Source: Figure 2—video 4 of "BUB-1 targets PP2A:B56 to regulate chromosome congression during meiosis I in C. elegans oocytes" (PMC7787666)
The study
The authors examine the role and regulation of the phosphatase PP2A in female meiosis I, using live imaging of fertilised oocytes dissected from C. elegans. PP2A is made of a catalytic, a scaffold and a variable regulatory subunit. PAA-1 is the only scaffold subunit in the worm; PPTR-1 and PPTR-2 are its two B56-type regulatory subunits.

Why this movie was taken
To compare oocytes with and without the B56 subunits. Four rows, top to bottom: wild type; pptr-1(RNAi); pptr-2Δ (deletion allele); pptr-2Δ+pptr-1(RNAi). Three columns: GFP::PAA-1 (grey; PP2A scaffold), mCherry::histone (grey; chromosomes), and merge (GFP green, histone magenta). Spinning-disk confocal, maximum-intensity projections; the GFP panels are labelled as despeckled. The intensity range printed for each channel is the same in all rows. The clock is in seconds relative to metaphase I (0 = the frame before chromosome separation is detected) and runs from -80 to 120 s in the frames supplied. Scale bar 10 µm.

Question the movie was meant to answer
Where is GFP::PAA-1 over time, how are the chromosomes arranged and how do they move, and does either differ between the four conditions?

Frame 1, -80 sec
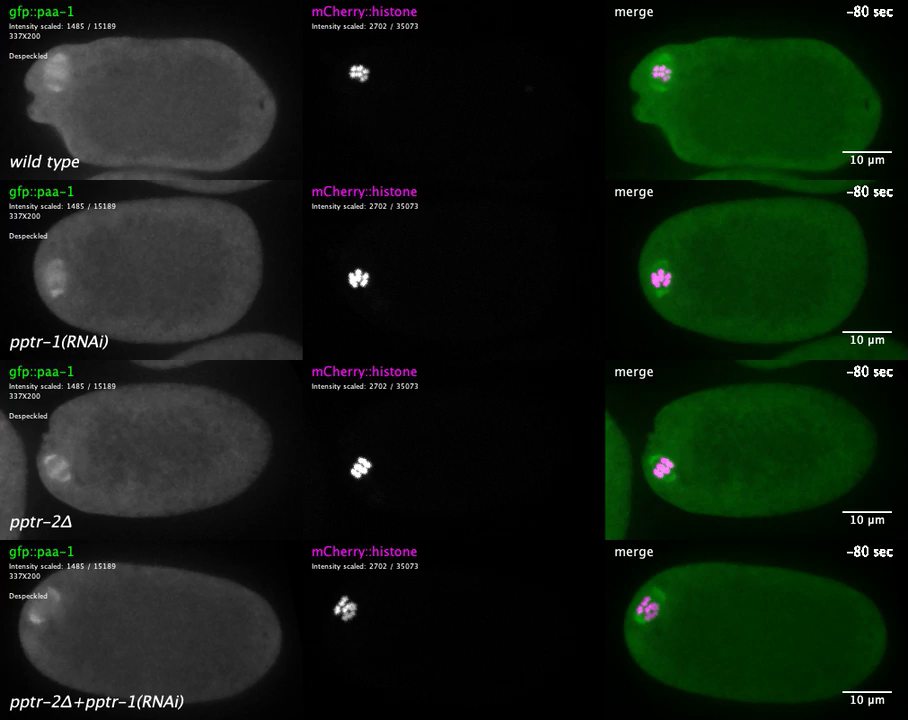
Each fertilised oocyte is preparing to halve its chromosome number in meiosis I. In *C. elegans*, six paired homologues (bivalents) align on a small spindle built without centrosomes near the cortex, then separate so that one set can leave in a polar body. Kinases and phosphatases together control spindle assembly and chromosome attachment. PP2A's catalytic subunit sits on the scaffold PAA-1, while the regulatory subunit helps choose location and substrates. In other cells, B56-bound PP2A stabilises correct attachments against Aurora kinase (PMC7072534). Removing PPTR-1, PPTR-2 or both tests which PP2A pool needs B56; because PAA-1 serves every PP2A complex, any remaining signal may reflect other regulatory subunits.

At 80 s before metaphase I, no oocyte has begun segregating. PAA-1 fills the cytoplasm and caps the spindle poles in all four. Wild type and both single depletions hold a second pool on the chromosomes. In pptr-2Δ, and less sharply in wild type, this forms a band across the middle of the bivalents, between the two lobes of each. That is where the worm ring complex, which promotes chromosome congression, assembles (PMC5222697), so PP2A is probably at this midbivalent. The double-depleted oocyte keeps pole caps as bright as those of the single depletions but has no such band, suggesting that B56 subunits act redundantly to bring PP2A there. Its bivalents also look more loosely and irregularly arranged than the compact wild-type group, although spindle orientation could contribute to that in a projection.

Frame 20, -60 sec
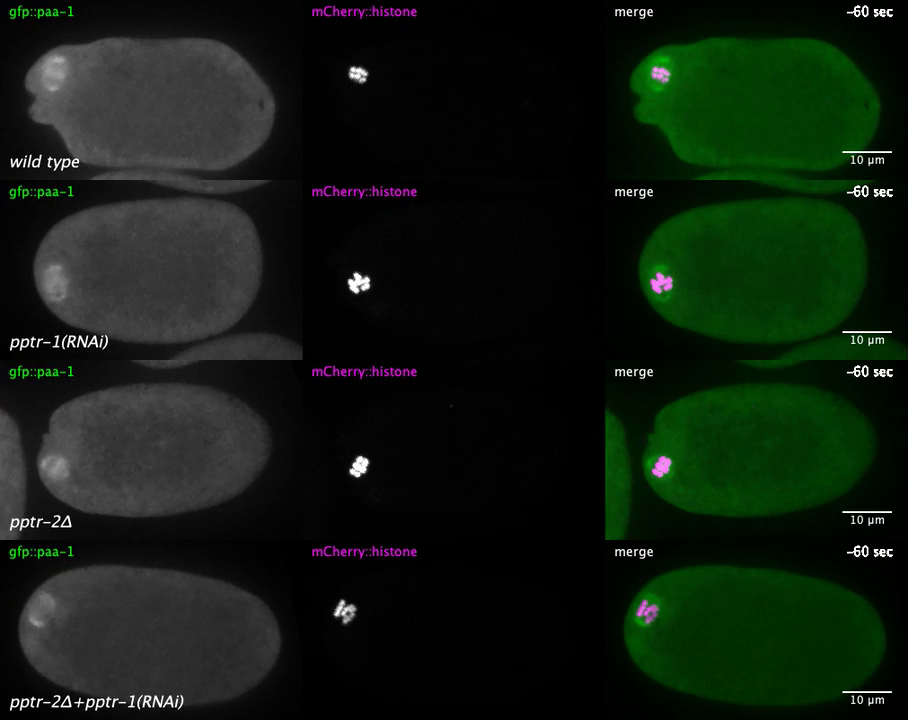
The oocytes are still holding their homologues together, but the spindles and bivalents are being repositioned before anaphase. In wild type the six bivalents stay in a tight group, with PAA-1 around and among them. The pptr-2Δ group stays compact and turns slightly while its two PAA-1 pole bands become less distinct. This fits the shortening and rotation that worm meiotic spindles are known to undergo before anaphase, though tilt in a projection could look similar. In pptr-1(RNAi) the bivalents shift into a more open cluster, and PAA-1 remains across the spindle.

The double-depleted oocyte also rearranges its chromosomes, but they do not tighten: an elongated bivalent now lies beside a looser, ring-like group. Persistence of this disorder over 20 s makes a single unlucky view less likely. Its PAA-1 still favours the pole regions, consistent with a B56-independent pool there. Probably, without B56-bound PP2A near the chromosomes, kinase activity goes less opposed and attachments are less stable, but this movie does not measure either.

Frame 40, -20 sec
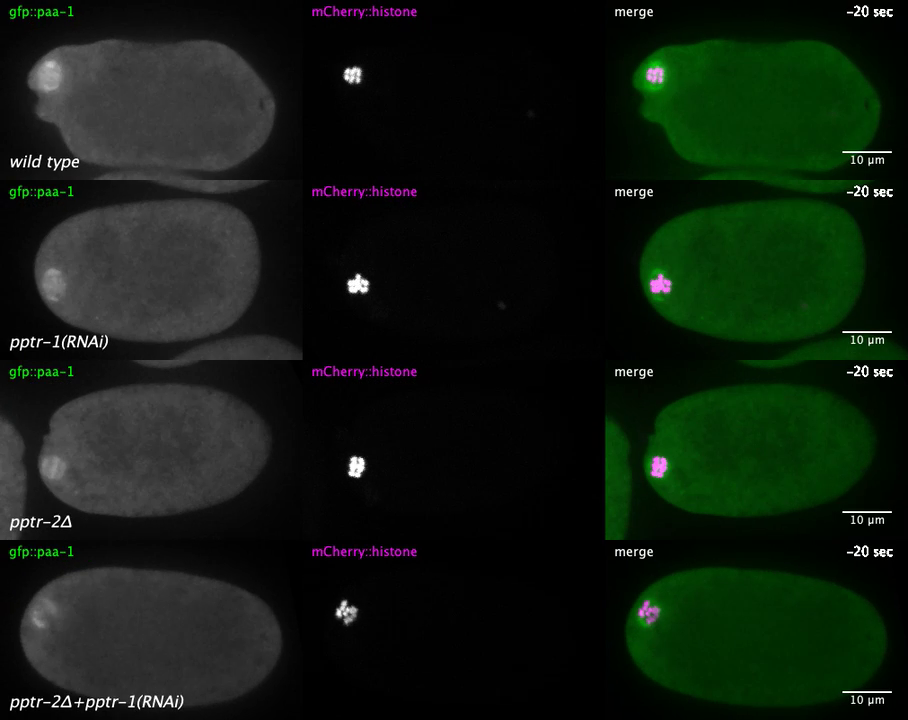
The oocytes are drawing their spindles in before anaphase, with homologues still joined, but not in step. In wild type the PAA-1 pole caps have closed from nearly 6 µm apart at -80 s to about 4.5 µm, and PAA-1 brightens around the tight bivalent group. In pptr-2Δ the poles close further, to under 4 µm, and the plate keeps turning. Its PAA-1 band stays between the two halves of the bivalents, flanked by weaker pole bands, so PPTR-1 probably suffices to hold PP2A at the midbivalent. In pptr-1(RNAi) the caps remain over 5 µm apart, with PAA-1 across an open, lobed cluster. This fits the shortening known in worm meiosis (PMC8963883), and suggests that either B56 subunit can keep PP2A near chromosomes. Wild-type brightening may partly reflect packing rather than new recruitment.

The double-depleted oocyte still holds PAA-1 in arcs around the spindle, with no enrichment over the chromosomes relative to their immediate surroundings. Its bivalents keep changing position, and the elongated one merges into the cluster, but they remain uneven and poorly aligned. So they still move, probably on microtubules; what fails is stable ordering, consistent with poorly regulated attachments. The disorder now spans 60 s, with anaphase near.

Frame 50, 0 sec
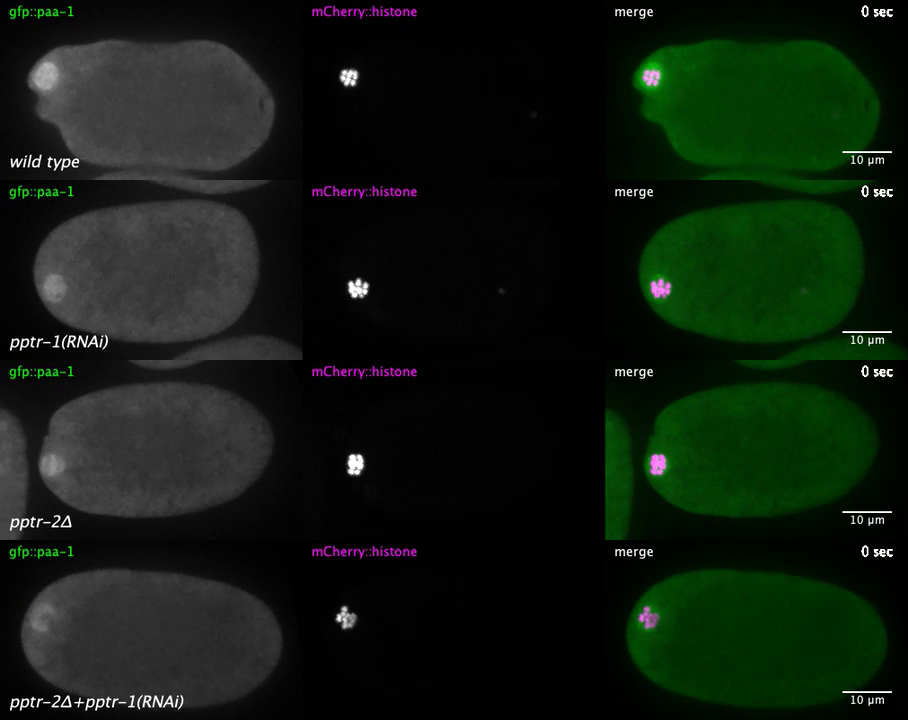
The oocytes reach the last moment before homologues visibly part, so cohesin between them is probably about to be cleaved by separase, though nothing has separated yet. In wild type, PAA-1 loses its remaining polar pattern and fills a compact, bright body around and among the bivalents. The pptr-1(RNAi) spindle, slower to shorten, now contracts into a smaller, rounder PAA-1 body, and its bivalents open into a clearer rosette, which fits a metaphase plate tilting toward an end-on view. The pptr-2Δ bivalents stay paired in two compact columns, with the PAA-1 band still running between their halves.

The double-depleted oocyte does not make this transition: its PAA-1 arcs lose about a third of their brightness above the cytoplasm in 20 s without filling in over the chromosomes, and its bivalents remain an uneven cluster. The fading could reflect pole reorganisation or a change in tilt, rather than loss of PP2A. Zero is meant to be set by each oocyte's own separation, but no separation can be seen here to check it; if the assignment holds, this disorder does not prevent anaphase onset. The shared clock cannot show whether it delays it.

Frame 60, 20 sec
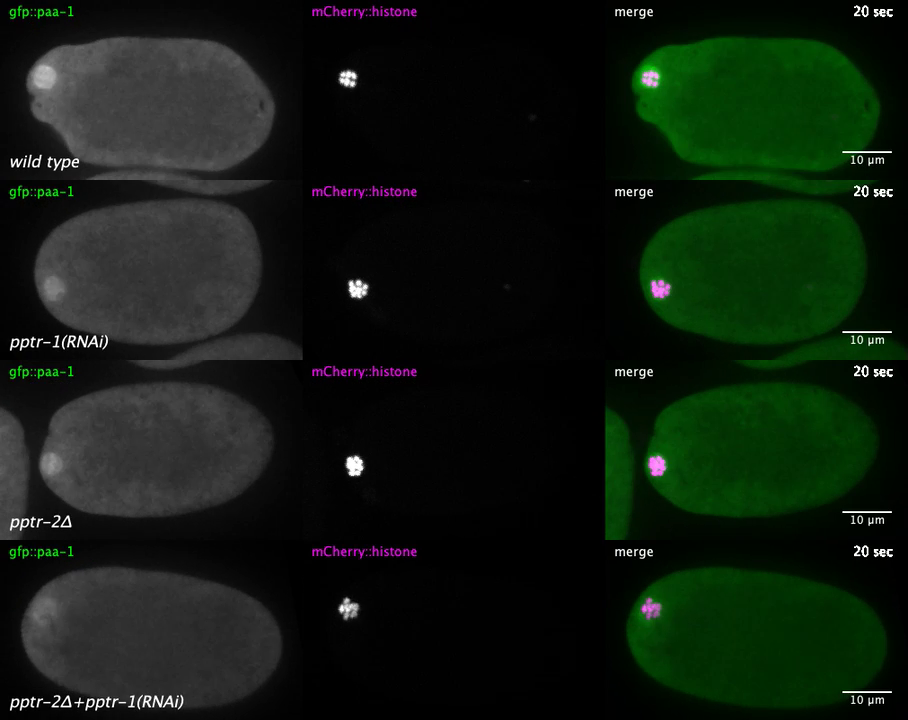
By the shared definition of time zero, homologues should now have begun to part, but no oocyte yet shows two separated chromosome sets. In wild type the bivalents form two close rows about 1.3 µm apart. These are probably the two halves of each bivalent seen from the side: similar rows, with nearly the same spacing, were already there before metaphase, so they do not by themselves show a split. PAA-1 stays bright around and among them. So PP2A has not left the spindle as anaphase starts.

The pptr-2Δ spindle changes most among the single depletions. Its chromosome columns become a rounder cluster and the outer PAA-1 bands fade toward the poles, consistent with further shortening or tilting. The central band remains between the chromosome halves, so the midbivalent pool outlasts the pole pool. The pptr-1(RNAi) rosette and its PAA-1 body change little.

In the double-depleted oocyte, the chromosomes and surrounding PAA-1 shift together by about 2 µm, partly perhaps because the oocyte itself turns, suggesting that the whole spindle moves rather than individual bivalents. The PAA-1 arcs blur into a faint patch, and the chromosomes stay irregular. Anaphase, if it has begun, therefore probably starts from an unaligned arrangement, though separation itself is not resolvable here.

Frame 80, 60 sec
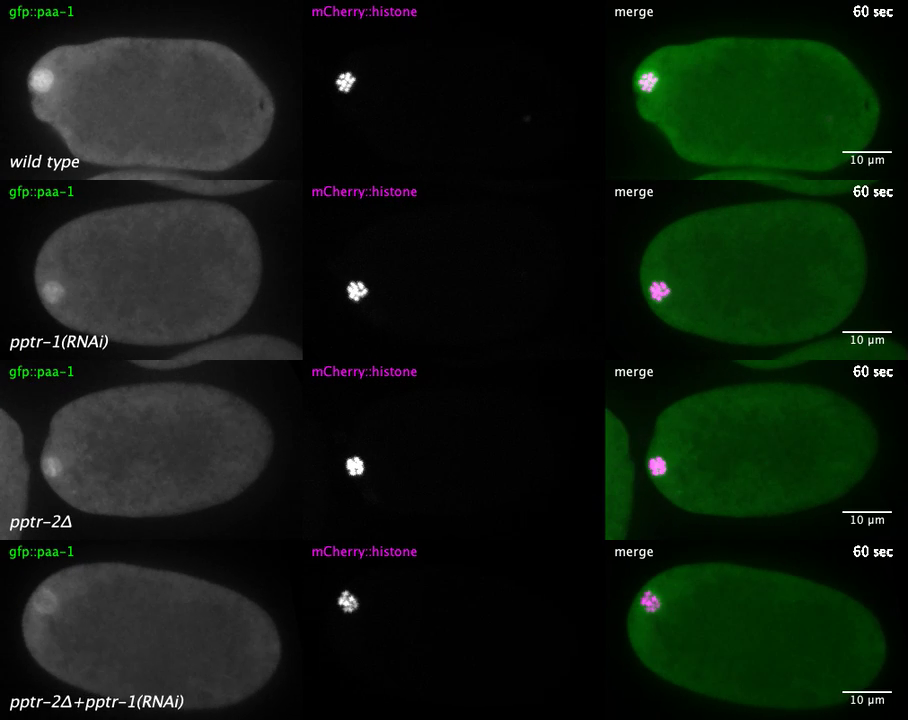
Homologues should be moving apart by now, yet none of the oocytes shows two sets side by side. The pptr-1(RNAi) chromosomes still form a rosette with PAA-1 spread fairly evenly over it, the pattern expected when a plate is seen end-on, so its two sets probably overlap along the viewing axis. The wild-type rows become a rosette-like cluster whose axis begins to swing, consistent with the spindle rotation known in worm meiosis (PMC8963883) and with an oblique view. The pptr-2Δ chromosomes also form a compact, rounded group, but a PAA-1 band still crosses its middle, which argues against a fully end-on view; its halves are probably still too close to resolve.

PAA-1 keeps building over the wild-type chromosomes, its peak above nearby cytoplasm rising by about a fifth since 20 s, so PP2A is retained and perhaps added as anaphase begins. Both single depletions keep it there more weakly. In pptr-2Δ the body narrows as the signal around the chromosomes fades, but the central band does not dim.

The double-depleted chromosomes briefly lie in slanted rows at 40 s, then regroup into a rounder, fragmented-looking cluster by 60 s. This could be partial separation followed by spindle rotation. PAA-1 now forms a faint rim around a slightly darker chromosome region, so PP2A still fails to concentrate there.

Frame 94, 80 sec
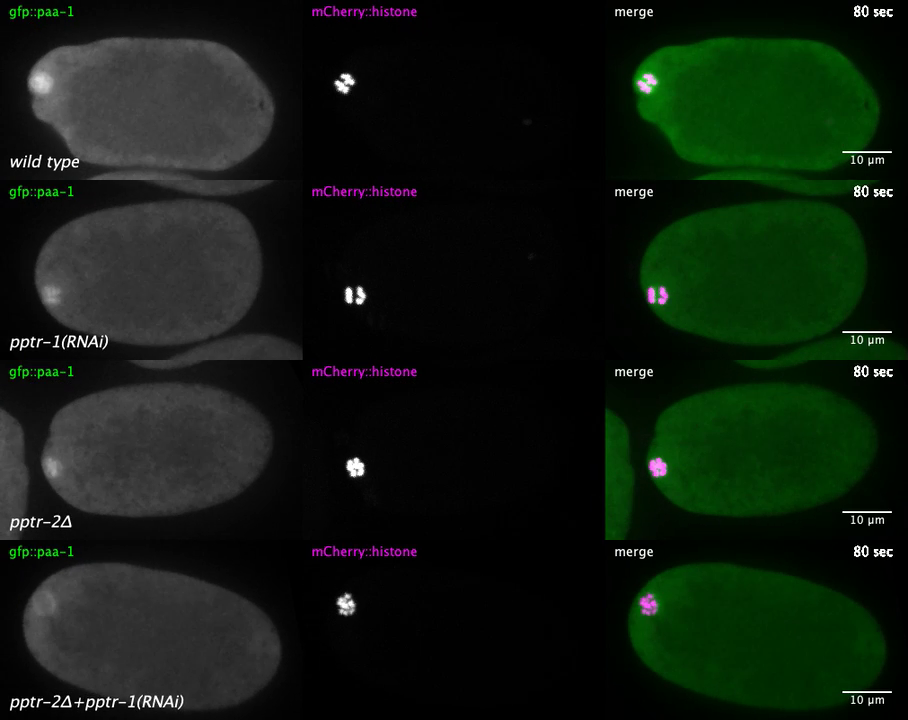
Homologue separation becomes visible in two oocytes at once. In pptr-1(RNAi) the rosette gives way to two facing chromosome sets, one nearly straight and one curved, with centres about 2.3 µm apart. Such a neat pair appearing within 20 s suggests that the spindle turned side-on, now across the cortex rather than along it, and exposed a split already under way, supporting the end-on explanation at 60 s. PPTR-2 is therefore probably enough for orderly segregation here. The wild-type cluster splits obliquely into two groups about 1.9 µm apart.

PAA-1 now peaks in the gap between the sets in both, rather than on their outer, poleward faces. In worm oocytes, central-spindle microtubules in this gap push the sets apart (PMC5684144), so PP2A is well placed to act there, although microtubules are not labelled here. The pptr-2Δ chromosomes have not visibly parted, but their central PAA-1 band sharpens. The signal is strongest in wild type.

The double-depleted chromosomes remain a fragmented cluster with no clean division into two sets, and PAA-1 still forms only a faint rim around them, with no central peak. Viewing angle could hide separation, but the disorder persists well into the expected time of anaphase.

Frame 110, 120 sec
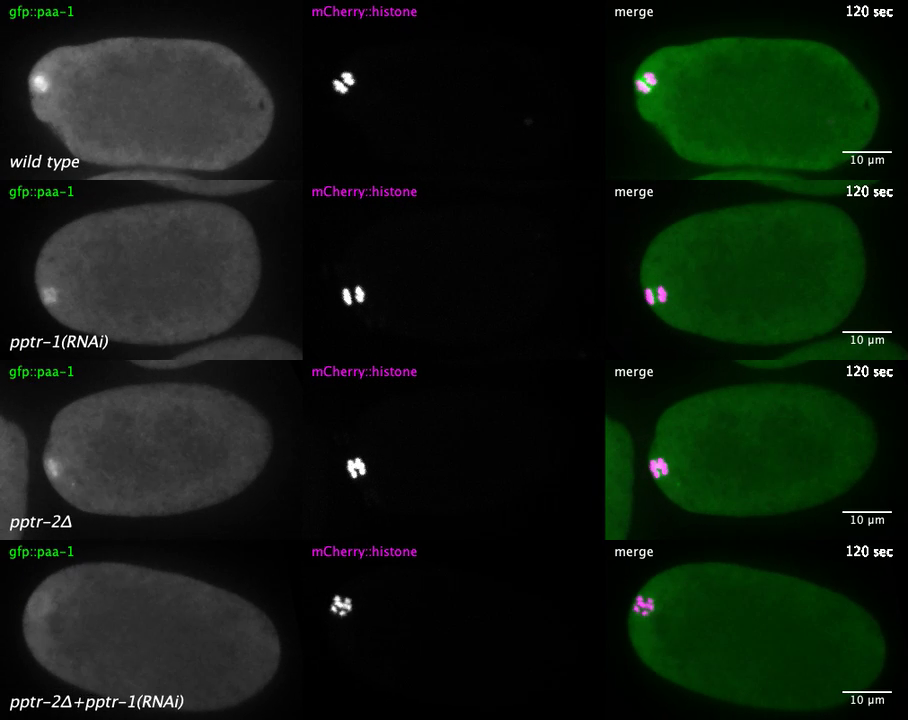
Homologue separation is now visible in all three oocytes that keep a B56 subunit. The wild-type groups resolve into two slanted, roughly parallel sets whose centres go from about 1.9 to 2.3 µm apart since 80 s. The pptr-2Δ group opens into two columns still joined at one end, either less advanced or seen obliquely. The pptr-1(RNAi) sets straighten into neat facing bars, but move apart only from about 2.3 to 2.5 µm, so this interval shows ordering more than further travel. Either B56 subunit thus appears sufficient for two-set segregation.

PAA-1 gathers between the sets in all three. In wild type it contracts to a smaller, brighter focus centred on the gap; in pptr-1(RNAi) it fills the space between the bars; in pptr-2Δ the band that lay across the joined bivalents now lies between the opening columns. PP2A therefore probably stays behind at the former midbivalent as the homologues leave and joins the central spindle, as SUMO-pathway proteins of the ring complex do in other worm oocytes (PMC5222697).

The double-depleted chromosomes instead resolve into several discrete masses with no two-set division, over an area barely larger than at 80 s. The PAA-1 rim fades further, leaving a haze with no central focus. Disordered attachments probably leave homologues without a common axis of separation; whether they missegregate cannot be determined by this time.

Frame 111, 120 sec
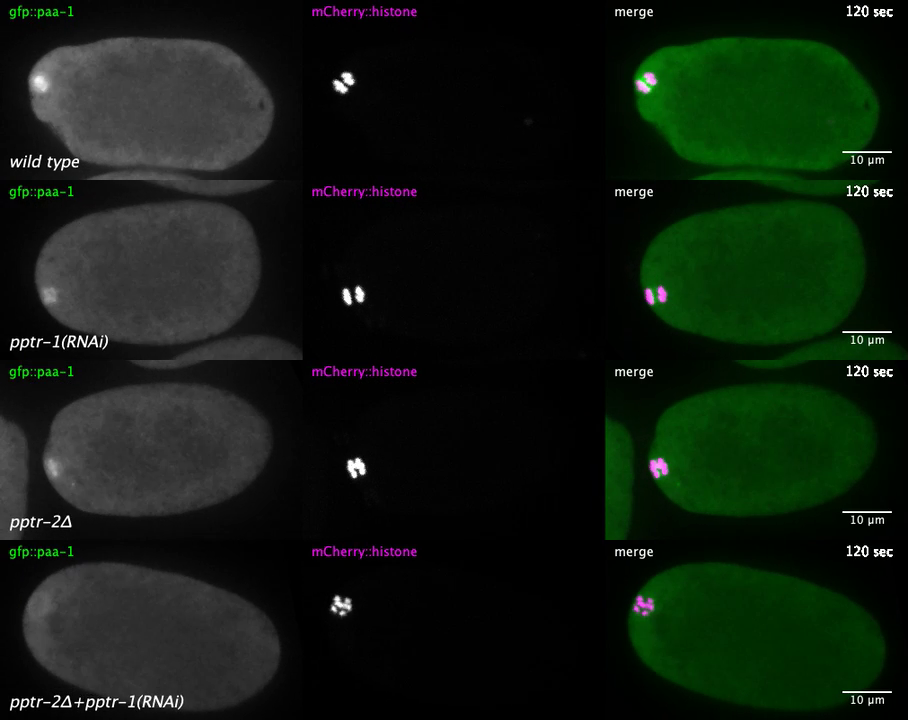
The oocytes have not moved on: the clock still reads 120 s, and chromosomes and PAA-1 are unchanged in all four, so this is a held last frame rather than a pause in anaphase. The movie ends before any polar body forms, leaving the fate of the double-depleted chromosomes unknown.

The endpoint does sharpen one comparison. The double-depleted oocyte keeps cytoplasmic PAA-1 only slightly below the level of the single depletions, by a little over a tenth, yet its peak spindle enrichment above nearby cytoplasm is less than half of theirs and has no focus between chromosomes. Its poles were also as bright as theirs at the start, so its defect looks like failed targeting of PP2A to the chromosomes rather than loss of the scaffold. Wild-type cytoplasm is about a quarter brighter than in the single depletions, so their weaker spindle signal may partly reflect less GFP::PAA-1 overall. PPTR-1 and PPTR-2 therefore probably share the job of bringing PP2A to the chromosomes, though each condition here is a single oocyte.

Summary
Each oocyte must align six bivalents on an acentrosomal spindle and then part the homologues into two sets. At -80 s, PAA-1 caps the spindle poles in all four oocytes and marks the chromosome region in all but the double depletion. In pptr-2Δ, and less sharply in wild type, this second pool is a band between the two halves of the bivalents, probably the midbivalent. From -80 s to 20 s the three spindles with a B56 subunit shorten, latest in pptr-1(RNAi), and PAA-1 loses its pole pattern while staying on the chromosomes. Two sets part in wild type and pptr-1(RNAi) by 80 s, while pptr-2Δ shows two partly joined columns at 120 s. In all three, PAA-1 ends concentrated between the parting sets.

The double-depleted oocyte begins with bright PAA-1 pole arcs, no central band and loosely ordered bivalents. Its arcs fade to a rim by 60–80 s and a haze by 120 s, and its chromosomes end as several separate masses. Either B56 subunit therefore probably brings PP2A to the chromosomes, where opposing kinases would be expected to support orderly attachment; neither kinase activity nor attachment is shown here.

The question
The movie answers this partly. Localisation is the clearest: PAA-1 occupies poles and then chromosomes and the space between sets when either B56 subunit remains, but without both it is not concentrated over the chromosomes at any time. Alignment also differs, with compact or rosette-like groups in three oocytes and disorder in the fourth (-80 to 20 s). Segregation is less certain. Two sets are clear in wild type and pptr-1(RNAi) from 80 s, less so in pptr-2Δ at 120 s, and absent in the double depletion. Tilt hides separation in projection, time zero is hard to verify in the disordered oocyte, and one oocyte per condition shows neither variability nor final missegregation.

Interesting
1. PAA-1 remains at the poles of the double-depleted spindle, as bright at -80 s as in the single depletions, then fades from 0 s. Another regulatory subunit may hold this pool, although residual PPTR-1 after RNAi could contribute. I am fairly confident of the pattern, not of the cause. Depleting RSA-1 or SUR-6 in this background, and using a pptr-1 null or degron, would test it.

2. The PAA-1 band in pptr-2Δ runs between the joined homologues from -80 s and between the opening sets at 120 s; wild type and pptr-1(RNAi) also end with PAA-1 in the gap. PP2A may thus pass from the midbivalent to the central spindle, whose microtubules push the sets apart in worm oocytes (PMC5684144). Confidence in the location is good, in the function low. Imaging with tubulin and a midzone marker, then degrading B56 after anaphase onset, would help.

3. The double-depleted chromosomes look dimmer per area and more fragmented throughout, under the same printed intensity range. In the paper's companion ASPM-1 recording, chromosomes of the oocyte depleted of the PP2A catalytic subunit are also dimmer than their control, which hints at a PP2A effect. Looser compaction, parting homologues or lower histone expression could explain it; confidence in any cause is low. Integrated histone intensity from z-stacks and condensin or homologue-specific markers would distinguish them.

